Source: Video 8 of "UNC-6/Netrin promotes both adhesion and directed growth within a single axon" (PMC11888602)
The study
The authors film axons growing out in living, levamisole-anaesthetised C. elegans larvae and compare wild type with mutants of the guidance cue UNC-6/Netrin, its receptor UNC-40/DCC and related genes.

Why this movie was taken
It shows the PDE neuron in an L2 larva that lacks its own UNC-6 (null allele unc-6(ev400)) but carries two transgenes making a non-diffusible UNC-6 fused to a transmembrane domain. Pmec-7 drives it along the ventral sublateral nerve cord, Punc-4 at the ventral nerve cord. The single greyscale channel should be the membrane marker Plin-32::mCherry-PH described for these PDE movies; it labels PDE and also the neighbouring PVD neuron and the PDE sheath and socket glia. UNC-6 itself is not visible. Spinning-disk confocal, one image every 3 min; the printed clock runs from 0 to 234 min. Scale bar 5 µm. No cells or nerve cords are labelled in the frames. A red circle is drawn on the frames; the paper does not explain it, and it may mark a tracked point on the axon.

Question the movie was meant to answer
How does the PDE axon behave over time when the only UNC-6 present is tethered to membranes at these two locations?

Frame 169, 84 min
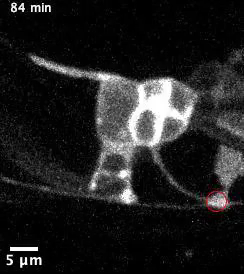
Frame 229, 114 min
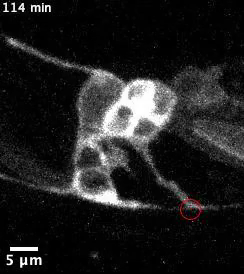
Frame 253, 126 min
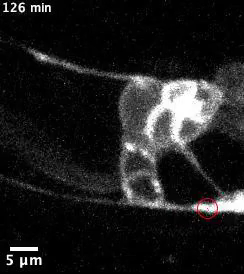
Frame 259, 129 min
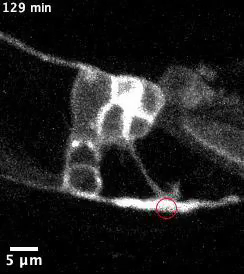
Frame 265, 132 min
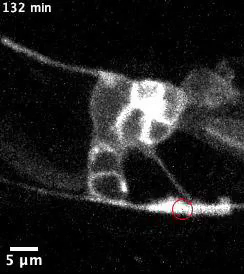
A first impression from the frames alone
A growth-cone-like sheet travels from the PDE tip to the soma while the distal contact holds. Seen: the fan near the held contact at 84 min lies beside mid-shaft at 93 min, near the soma at 99 min, merges with the soma base at 105 min, and is a lobe against the adjacent cells at 114 min. The distal contact never lets go. Ordinary retraction would bring the tip back with the growth cone. Inference: either the protrusive zone moves retrogradely over its own shaft, like an actin wave running the wrong way, or the free sheet swings back and fuses with the shaft side. Both imply that protrusion polarity and adhesion can separate. That is unexpected if tethered UNC-6 holds UNC-40-driven protrusion at the contact.

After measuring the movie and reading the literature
An axon branch swings back to its soma
In one worm whose only netrin is membrane-tethered, a fan-shaped branch rose from the axon's anchored tip and swung back onto the axon and cell body while the tip stayed attached; for a while afterwards the axon ran about 2 µm from its old line.

PDE normally drops an axon to the ventral sublateral cord, pauses there and puts out short-lived dorsal and ventral branches. In this animal the only UNC-6 is membrane-tethered. The first reader saw a growth-cone-like sheet move from the axon tip to the soma while the tip kept hold. This was seen once: 1 of 7 axons in 6 movies, and 1 of 2 large fans in this movie. Cell identity and mechanism could not be tested, because one membrane label marks PDE, PVD and glia.

The movement is real. After registration the sheet's distance from the soma exit falls from 13.7 to 2.1 µm between 87 and 108 min, with overlapping outlines at each step; values near the soma are clipped by the mask. A strand reaches the cord throughout, but the contact dims about threefold and slides about 2 µm.

The route was misread. Until 93 min the sheet is a dorsal branch with its stem at the contact and dark background between it and the shaft. It swings back, lies on the distal shaft at 96 min, reaches the soma by 99 min, and leaves a small loop that is closed by 108 min. This favours the first reader's second alternative, a free sheet that swings back, over an actin wave; known waves straddle the neurite, mostly run outward and are faster.

The shaft also moved. From 111 to 126 min the only strand from soma to contact lies about 2.3 µm posterior of the old line, in continuity with the sheet's trailing edge. This did not last: it drifted back to near the old line by about 150-180 min. The simplest ending is that the branch zippered onto or was absorbed by the shaft and pulled it sideways, as axon loops collapse in culture. Replacement of the old proximal shaft is possible, about 0.2: a free-ended strand at 108 min and no clear doubling of signal fit it, but both are weak. The lobe at 114 min cannot be linked to the sheet.

No other movie shows the full sequence, although dorsal or backward fans occur in unc-6 and unc-40 mutants too, so a role for tethered UNC-6 is not shown. The paper already reports excess dorsal branches and separable adhesion and direction. I found no branch returning to its soma there, nor in searches of titles and abstracts.

Verdict: a visible single case of a known kind, a dorsal branch, with an unusual ending.

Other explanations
1. Retrograde actin-wave-like protrusion on its own shaft: about 0.1. For: the lower attachment shifts towards the soma at 96-105. Against: sheet is off the shaft until 93 min; 0.65 µm/min against 2-3 µm/min for hippocampal waves. No actin label.
2. Zippering or reabsorption of the branch, with the old shaft kept and pulled sideways (how the loop ends): about 0.55. For: merge starts distally, loop closes by 108, and the shaft later drifts back to near its old line. Against: no doubling of strand signal after closure: medians before/after about 430/390 at y=168 and 435/490 at y=176. The ranges are wide (310-519 and 262-465; 169-525 and 376-676), so this is weak, and y=176 goes slightly up.
3. Replacement of the proximal shaft: about 0.2 (see novel case).
4. PVD or glial sheet: below 0.1 for 78-96 min, 0.15-0.2 for 105-114 min, including the lobe. PVD's axon follows PDE, and a bright process comes along the cord from the PVD side by 114-123 min.
5. Distal collapse plus new protrusion at the soma: about 0.1; overlaps argue against it but 3-min sampling allows it at 99-102.
6. Drift, focus, repeated frames or display: below 0.05 after registration.
Rivals 2 and 3 are ways in which the best explanation could end, so the figures are not meant to sum to 1.

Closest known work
Nearest opened: PMC11888602 (source): excess dorsal branches and held adhesion without direction in this strain. Left as new: one branch that sweeps back onto its own shaft and soma, with a temporary 2.3 µm shaft shift.
PMC5741660 (opened, passages): growth-cone-like actin waves, mainly anterograde, 2-3 µm/min, on the shaft; here off the shaft, towards the soma, slower.
PMC5478281 (opened, passages): shaft zippering and collapse of closed loops; same loop geometry, but between different axons in culture.
PMC11760026 (not opened; abstract only): separable polarity and protrusion in dorsally migrating C. elegans growth cones.
PMC3549987 (not opened; abstract only): zebrafish motor branches by bifurcation and collaterals.
PMC10167995 (not opened; abstract only): axonal fusion after injury in C. elegans, after severing.

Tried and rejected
Retrograde wave along the shaft: rejected as the simple reading, since sheet and shaft are apart until 93 min. Drift: removed; septum within 3 px. Collapse and regrowth: disfavoured by overlaps, with clipped masks as a limit. Strand doubling: not clear either way. Lasting shaft relocation: dropped, because the shaft drifts back. The 114-min lobe as the same sheet: not shown. The second, very bright fan at 138-168 min: not a repeat; it stays near the cord, falls back and may be PVD. Red circle as sole evidence of the contact: not used.

